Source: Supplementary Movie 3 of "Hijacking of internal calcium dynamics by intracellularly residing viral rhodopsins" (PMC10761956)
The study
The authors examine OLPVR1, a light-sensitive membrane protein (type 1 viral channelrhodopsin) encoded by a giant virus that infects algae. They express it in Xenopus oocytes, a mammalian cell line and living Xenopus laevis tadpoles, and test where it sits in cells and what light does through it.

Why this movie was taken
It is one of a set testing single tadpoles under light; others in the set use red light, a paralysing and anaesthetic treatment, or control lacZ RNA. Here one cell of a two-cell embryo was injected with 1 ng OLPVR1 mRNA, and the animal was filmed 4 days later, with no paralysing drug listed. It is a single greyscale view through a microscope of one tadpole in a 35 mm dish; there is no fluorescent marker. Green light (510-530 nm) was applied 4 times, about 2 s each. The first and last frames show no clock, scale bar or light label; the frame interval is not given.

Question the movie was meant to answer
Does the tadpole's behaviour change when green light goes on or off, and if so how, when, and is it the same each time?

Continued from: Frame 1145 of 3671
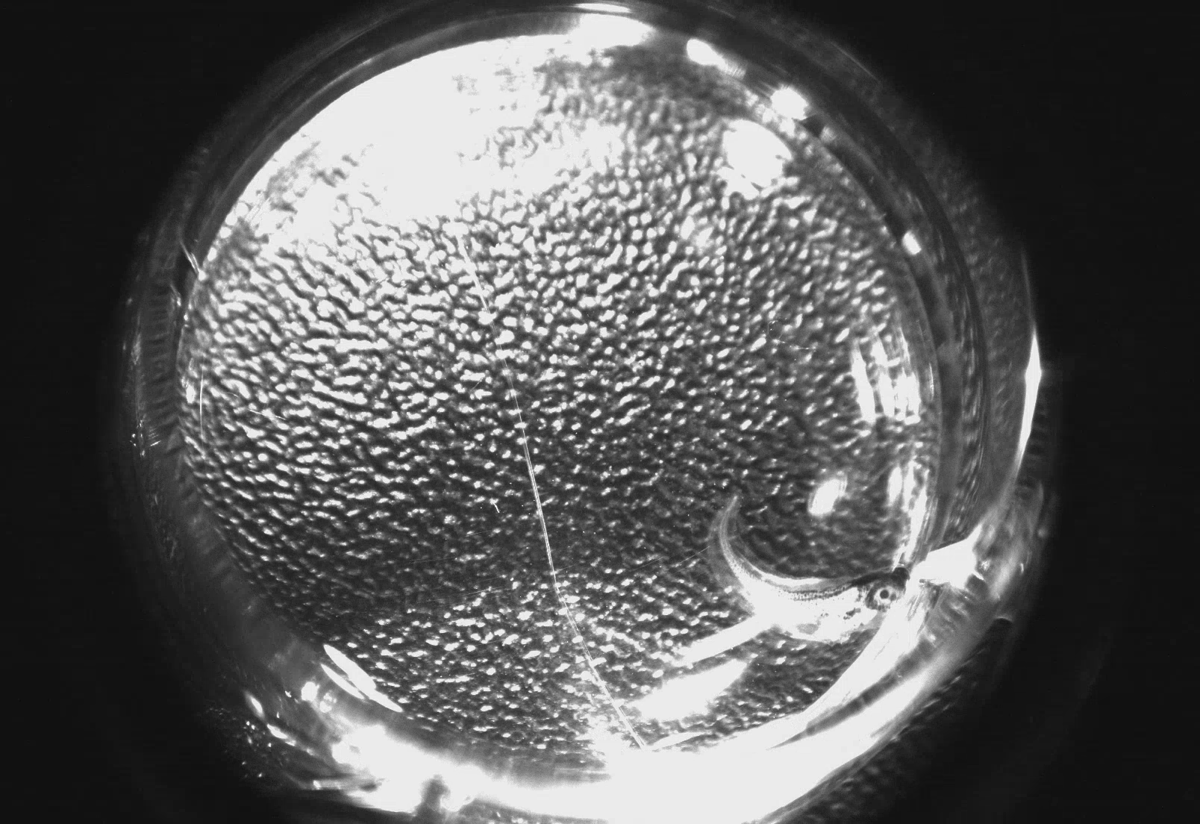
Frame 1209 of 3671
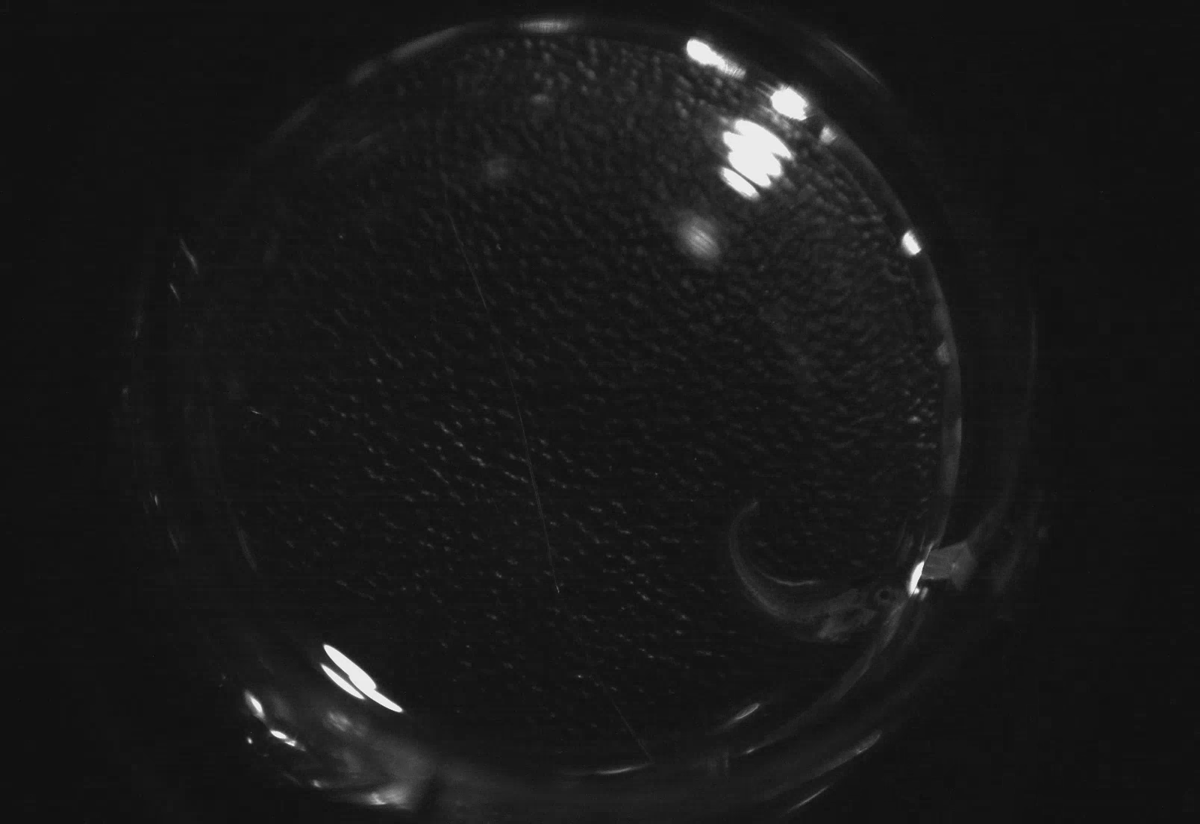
The tadpole keeps its one-sided curl for the rest of the second exposure, then starts to tighten it as the light goes. Through about frame 1198 the tail barely changes and the eye stays fixed beside the wall, so the flexion is sustained without any beat or alternation. The main light drops between 1198 and 1205, leaving only its edge. By 1209 the tail tip lies clearly further inward, with the whole end of the tail hooked, so this is more than the thin fin fading from view.

The plateau was therefore not a mechanical ceiling: the concave-side muscle could still shorten more. A renewed bend within about ten frames of dimming could be an off-response. In hatchling Xenopus, dimming excites the pineal eye and starts swimming within 70-110 ms [PMC9810627], although a one-sided hook is not a swimming bout. It could also be a fresh burst of motor drive that happened to coincide. OLPVR1 current should decay after light-off, though calcium already released in muscle could outlast it. Full exposure lasted roughly 235 frames.

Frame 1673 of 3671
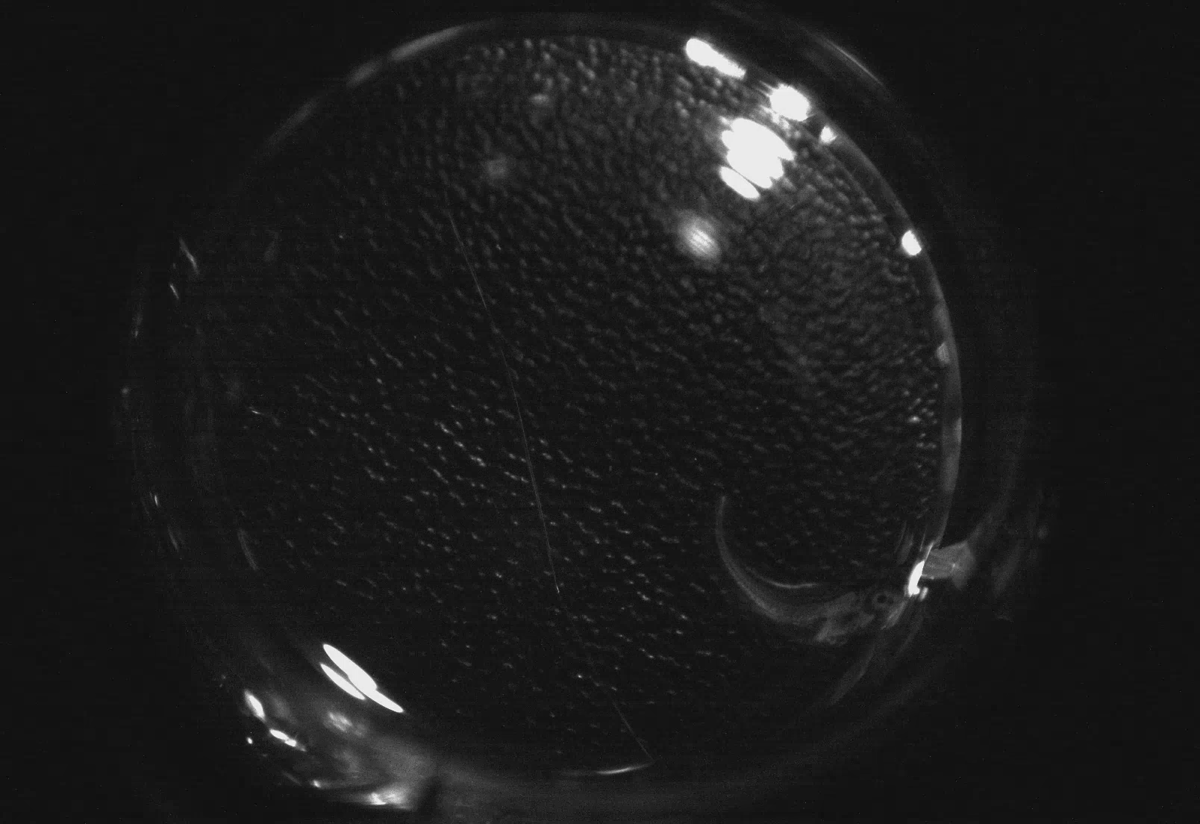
The tadpole first curls much further in the dark, then slowly uncurls. As the last of the beam leaves after frame 1209, its tail hooks strongly inward by about 1240. This adds roughly twice the bend that the light itself had produced. The head gives a brief jerk at about 1240, and the tail tip still flicks slightly until about 1280. It then opens smoothly to about 1340, stays nearly still to about 1470, and opens further into a smooth C by 1673, with the head resting at the wall.

The added flexion thus builds over tens of frames but fades over hundreds. The quick hooking and the head jerk suggest a burst of motor drive, as in the twitching after the first pulse, though it was briefer and milder here. OLPVR1 current itself should end sooner than the smooth decline, so slow calcium clearance or lingering tone probably holds the muscle, with elastic recoil and drift helping it open. No bend to the opposite side is seen. The near-return to a looser C gives the third pulse a usable baseline.

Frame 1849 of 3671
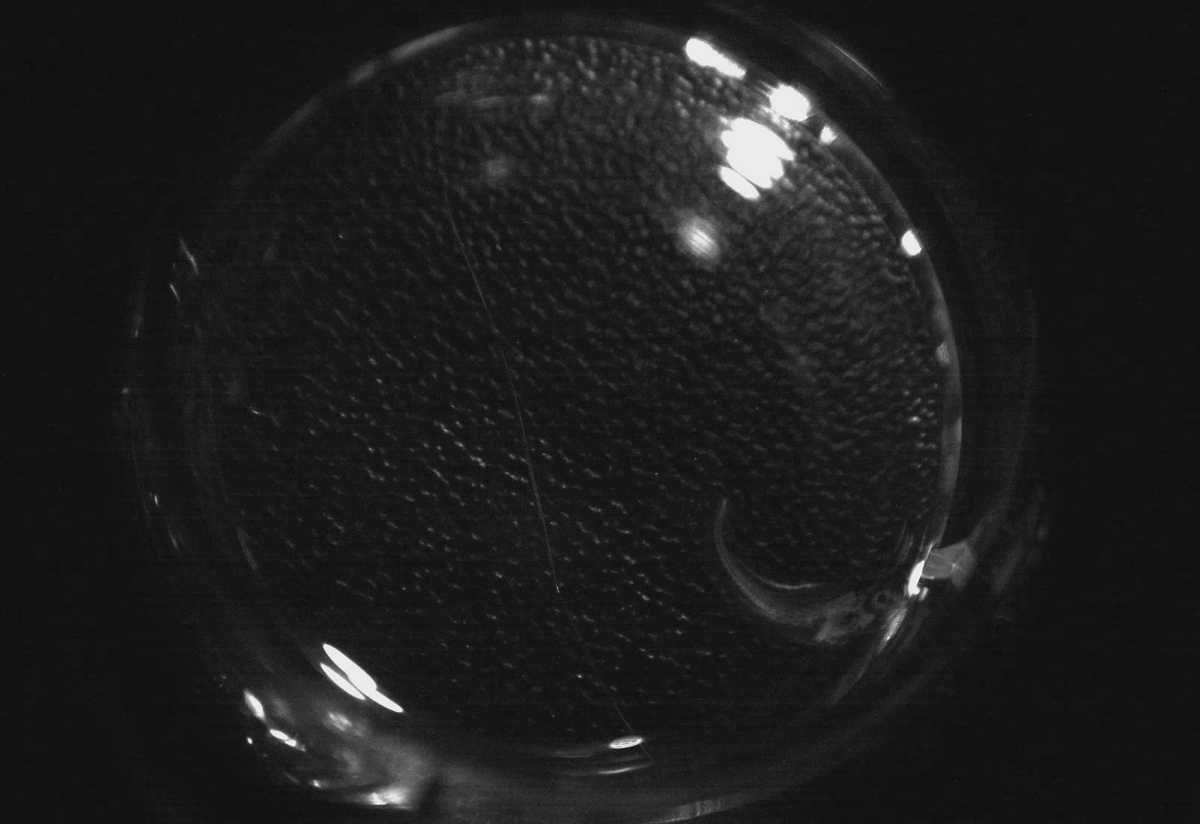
The tadpole has stopped uncurling and now rests in its C, with the tail tip, eye and belly holding the same places from frame 1673 to 1849. The slow relaxation after the second exposure has therefore reached an end point. Active shortening on the concave side has probably faded to little or nothing, leaving a posture set by elasticity of the notochord and skin and by the curved wall. A low, steady muscle tone would look the same, since outline alone cannot show calcium.

This quiet spell without light matters as a control: the curl does not recur spontaneously here, which strengthens its link to light exposure.

New glints on the wall beside the head and along the dish rim at 1849, absent at 1820, probably mark the edge of the third beam. The body has not reacted, as in both earlier trials at this stage. If the effect repeats, the tail should curl toward the same side after a short delay.

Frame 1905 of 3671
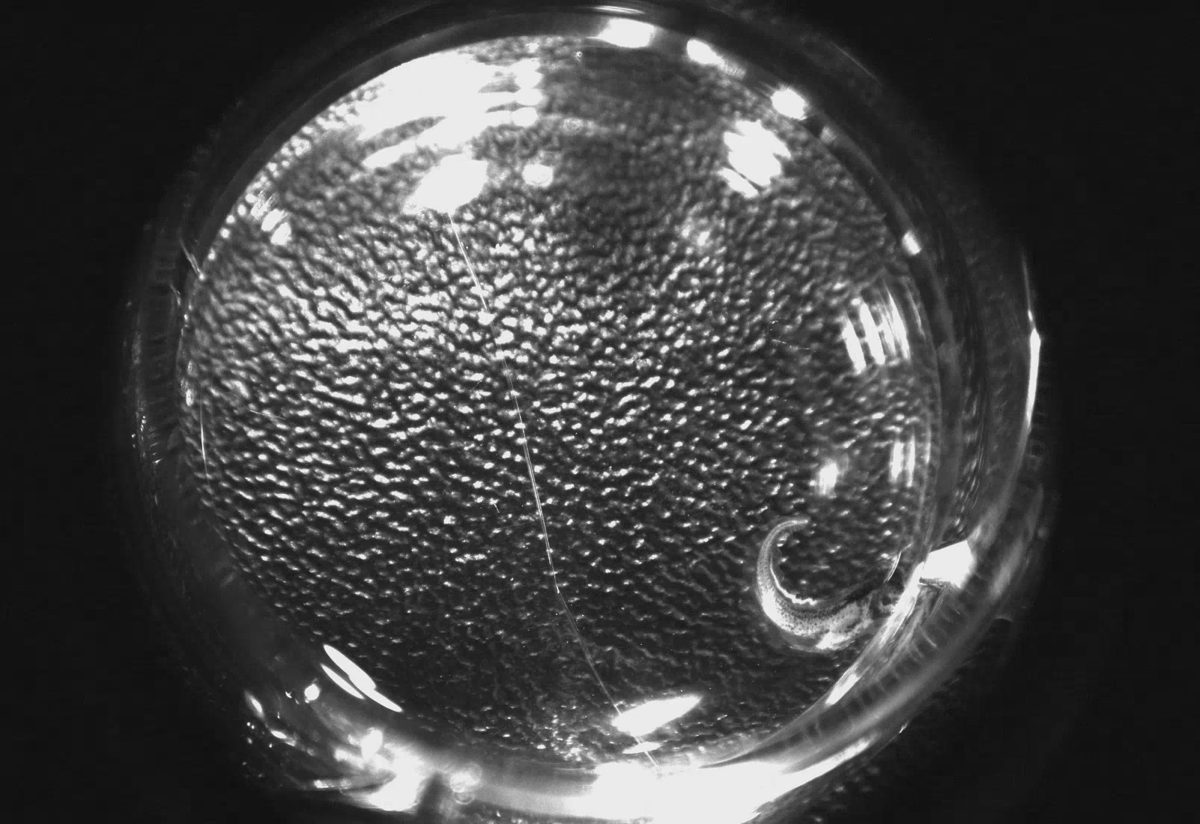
The tadpole answers a third exposure toward the same side, now in two steps: a gradual curl, then a sudden snap. Full light arrives between about frames 1856 and 1868. The tail tip is already drifting inward by 1877 and creeps on through 1898. By 1905 the whole tail has whipped firmly toward the head, which stays near the wall. In seven frames it moves more than in the twenty or so before. No opposite bend appears, so this is a one-sided contraction, not swimming.

Three flexions in the same direction, separated by a quiet dark spell, make chance very unlikely. The gradual part begins within roughly 10-20 frames, as early as in the second trial or earlier, so priming by residual calcium gains no clear support from this settled animal. The creep fits slowly rising calcium or tone in concave-side muscle. The snap looks more like muscle fibres firing together, after motor neurons, or the fibres themselves, reach spike threshold. OLPVR1 probably drives both, directly or indirectly. Native light sensing remains possible, and only the lacZ controls can exclude it.

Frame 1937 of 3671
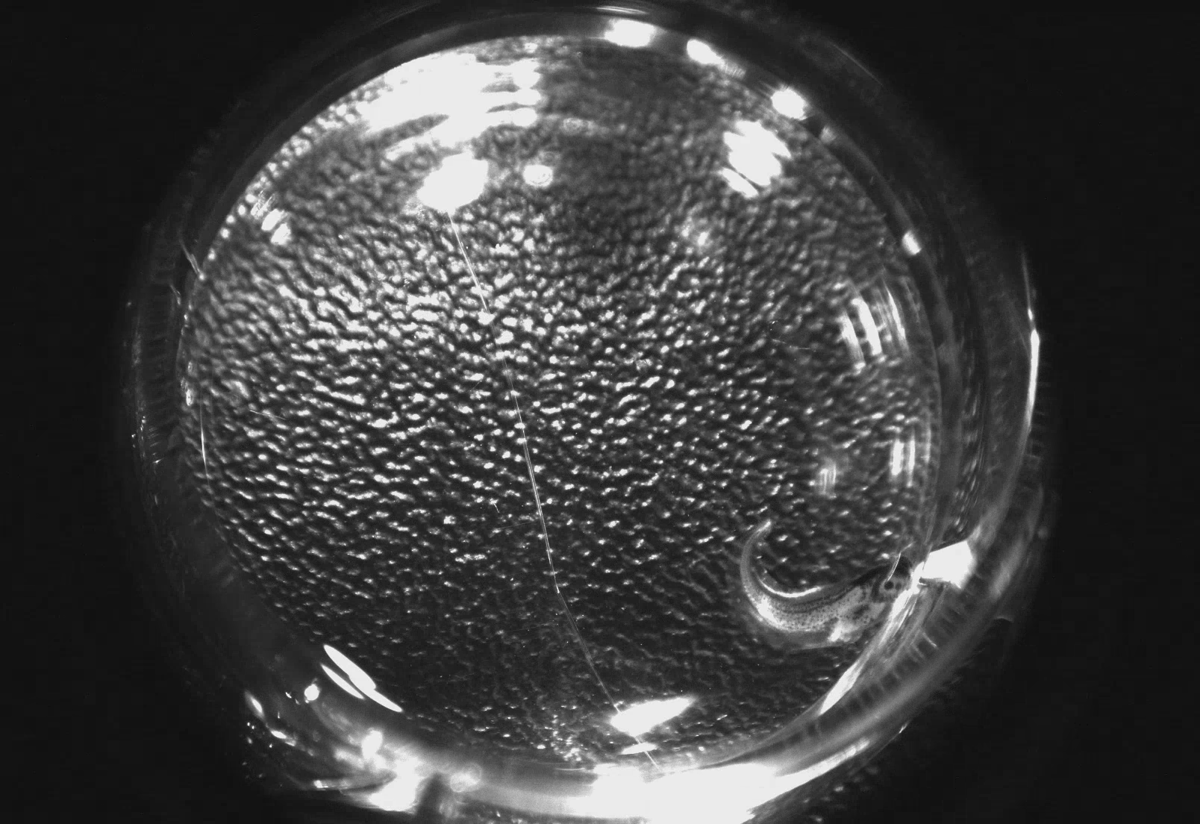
The tadpole drives its third curl to a brief peak and then partly lets go while the light is still on. The tail tip reaches furthest toward the head at about frame 1910, with the head drawn slightly toward the tail and the fin thrown into small folds on the concave side. By 1919 the trunk has opened again and the head has sprung back past its old place along the wall. From 1926 to 1937 the shape changes more slowly, leaving a shallower, still one-sided hook, with no swing to the opposite side.

The response therefore has a short, strong twitch on top of a weaker sustained bend. The rise and release, each within about ten frames, suit a volley of muscle action potentials better than a change in OLPVR1 current under steady light, although channelrhodopsins commonly pass a peak that decays to a plateau.

Release this quick shows that the body can unbend fast. That weakens the idea that slow calcium clearance alone explains the long uncurling after light-off; lingering motor drive or passive drift becomes more plausible.

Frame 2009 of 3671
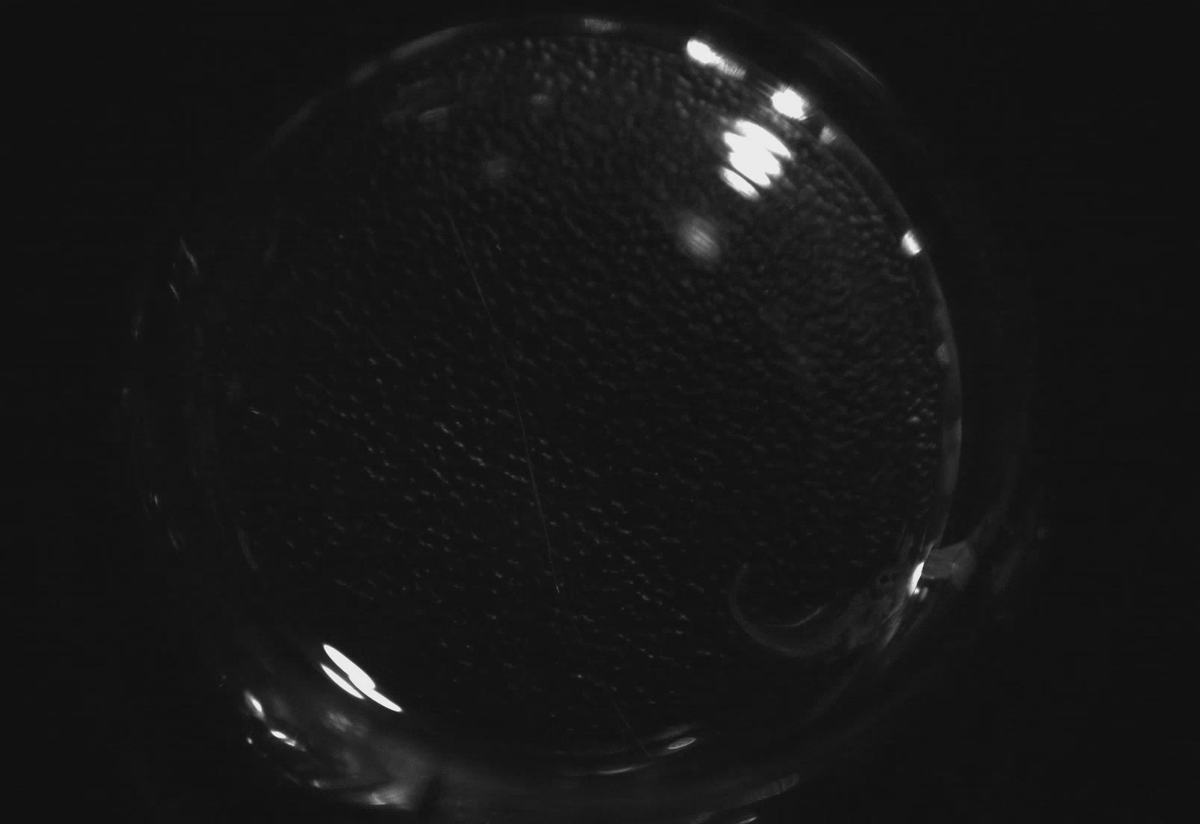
The tadpole gradually lets out its third curl while the light is still on, and its head will not keep still. From frame 1937 to 1997 the tail creeps outward, away from the concave side, by small uneven steps. The head tilts and shifts along the wall, and the eye is partly hidden and then shown again between frames. It therefore shows a fast partial release followed by a slow one. Declining OLPVR1 current, fading motor drive or calcium re-uptake could each weaken the muscle, and pivoting of the trunk contributes. The small head movements suggest that trunk muscle near the head is still being driven on and off.

The main beam goes off between frames 1997 and 2003, and the tail stays bent. The marked extra tightening that followed the end of the second exposure has not appeared by 2009, so a consistent light-off response is not supported, though it could still develop. This exposure lasted about 140 frames, longer than the first but shorter than the second, so the light dose was not equal between trials.

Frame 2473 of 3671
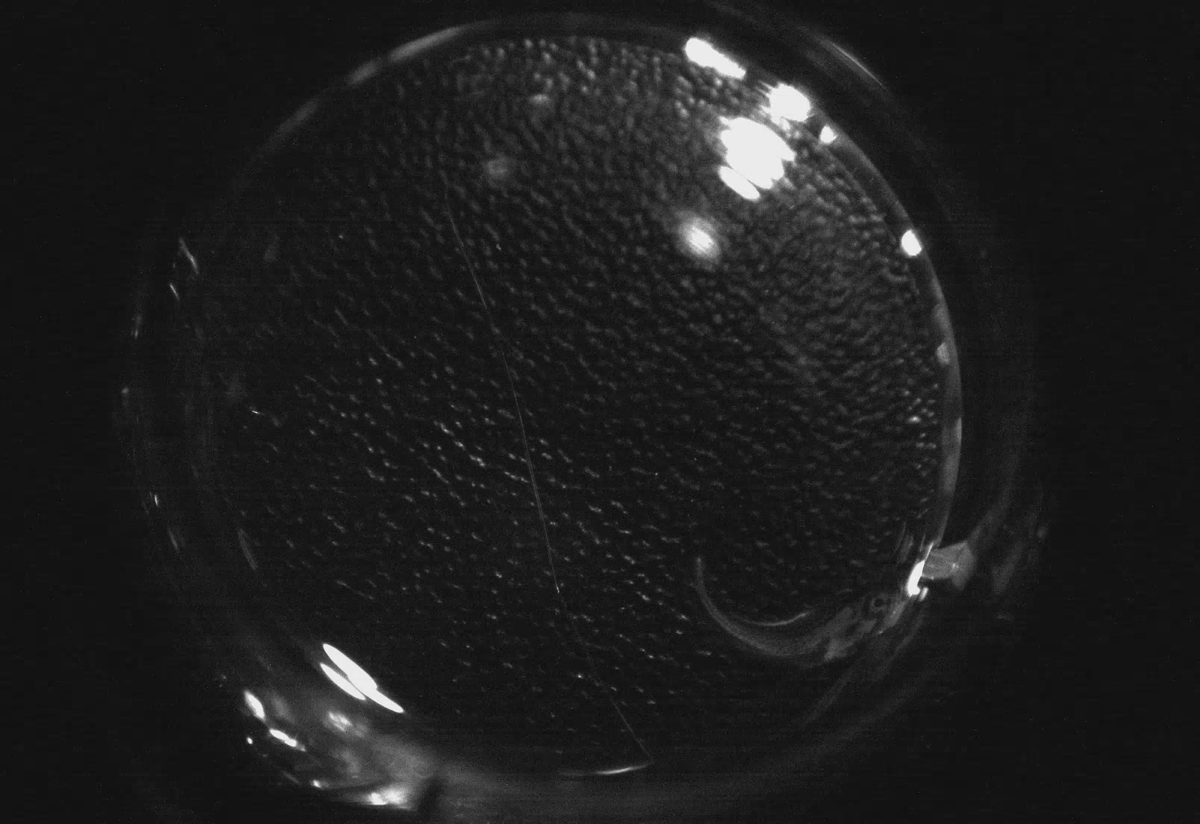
The tadpole stays restless after the third exposure and only later uncurls. The beam's edge still shows at frame 2009 and fades over the next few tens of frames. Around 2017-2031 the tail hooks a little further inward, but no whole-body jolt like that after the first pulse is caught. Until about 2200 the head shifts back and forth along the wall by up to a twentieth of the body length, and the tail tip makes small flicks, as when it springs outward at 2185 and returns by 2192. From about 2230 these movements stop. The tail opens smoothly into a wide C by 2473 as the head slides back.

Two processes therefore follow the light. The small, fast, reversing movements imply that motor circuits are still firing, long after OLPVR1 should have closed. Once they stop, the slow smooth opening looks like fading tone and elastic recoil. A bend lasting hundreds of frames thus need not mean that calcium in muscle clears that slowly, because fresh motor drive could renew it. Full recovery argues against lasting muscle damage or contracture, and the loosened body gives the fourth pulse a clear baseline.

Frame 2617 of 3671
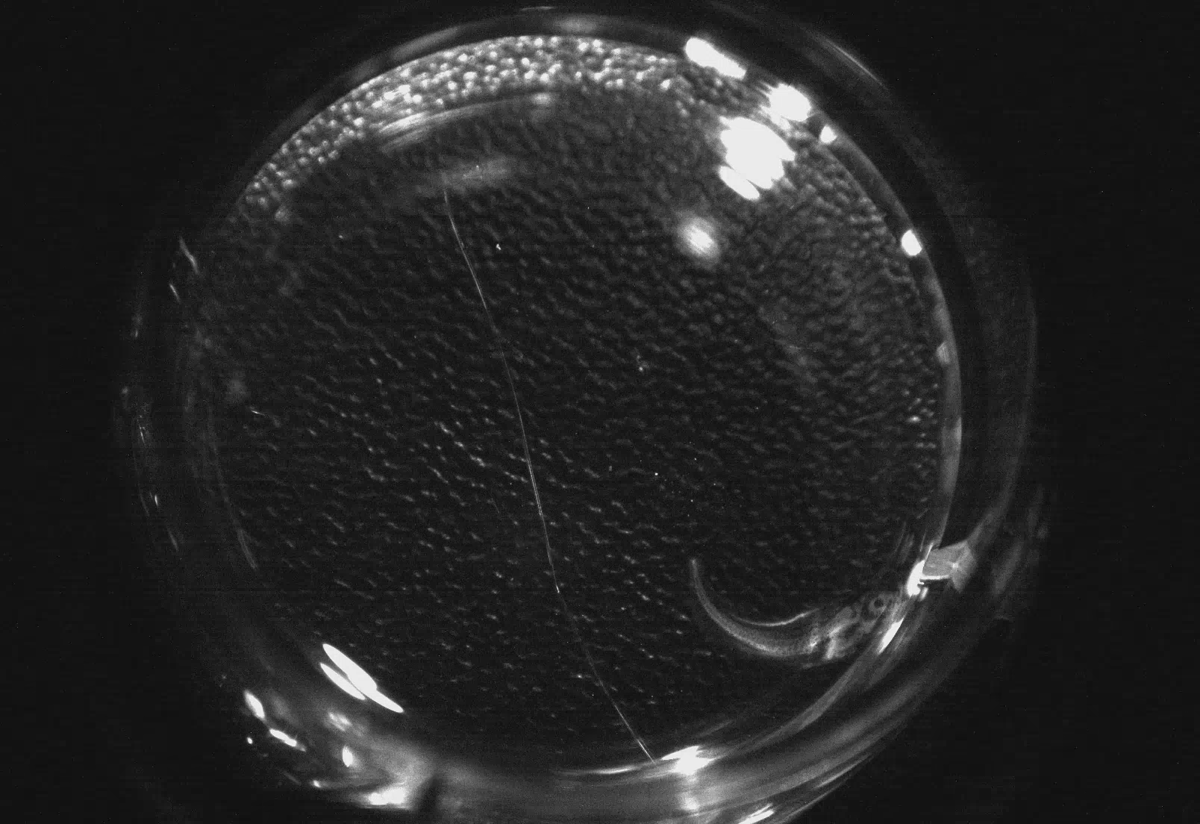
The tadpole rests in its wide C through the dark interval, so recovery from the third curl has reached an end point, as it did after the second. Tail tip, belly and head keep their places from frame 2473 to 2593, and no spontaneous curl or swimming bout appears. This second quiet spell strengthens the link between flexion and light. It also suggests that whatever motor drive or muscle calcium outlasted the third exposure has fallen below what is needed to shorten the fibres further, although a low, steady tone would look the same.

Light reaches the dish and the wall beside the animal between frames 2593 and 2617, probably as the leading part of the fourth exposure. The tail has not curled; its tip lies at most slightly further outward, and the better-lit fin edge could account for that. OLPVR1 may already be opening, but as in earlier trials the muscle has not yet visibly responded. A repeat would bring a curl toward the concave side within tens of frames.

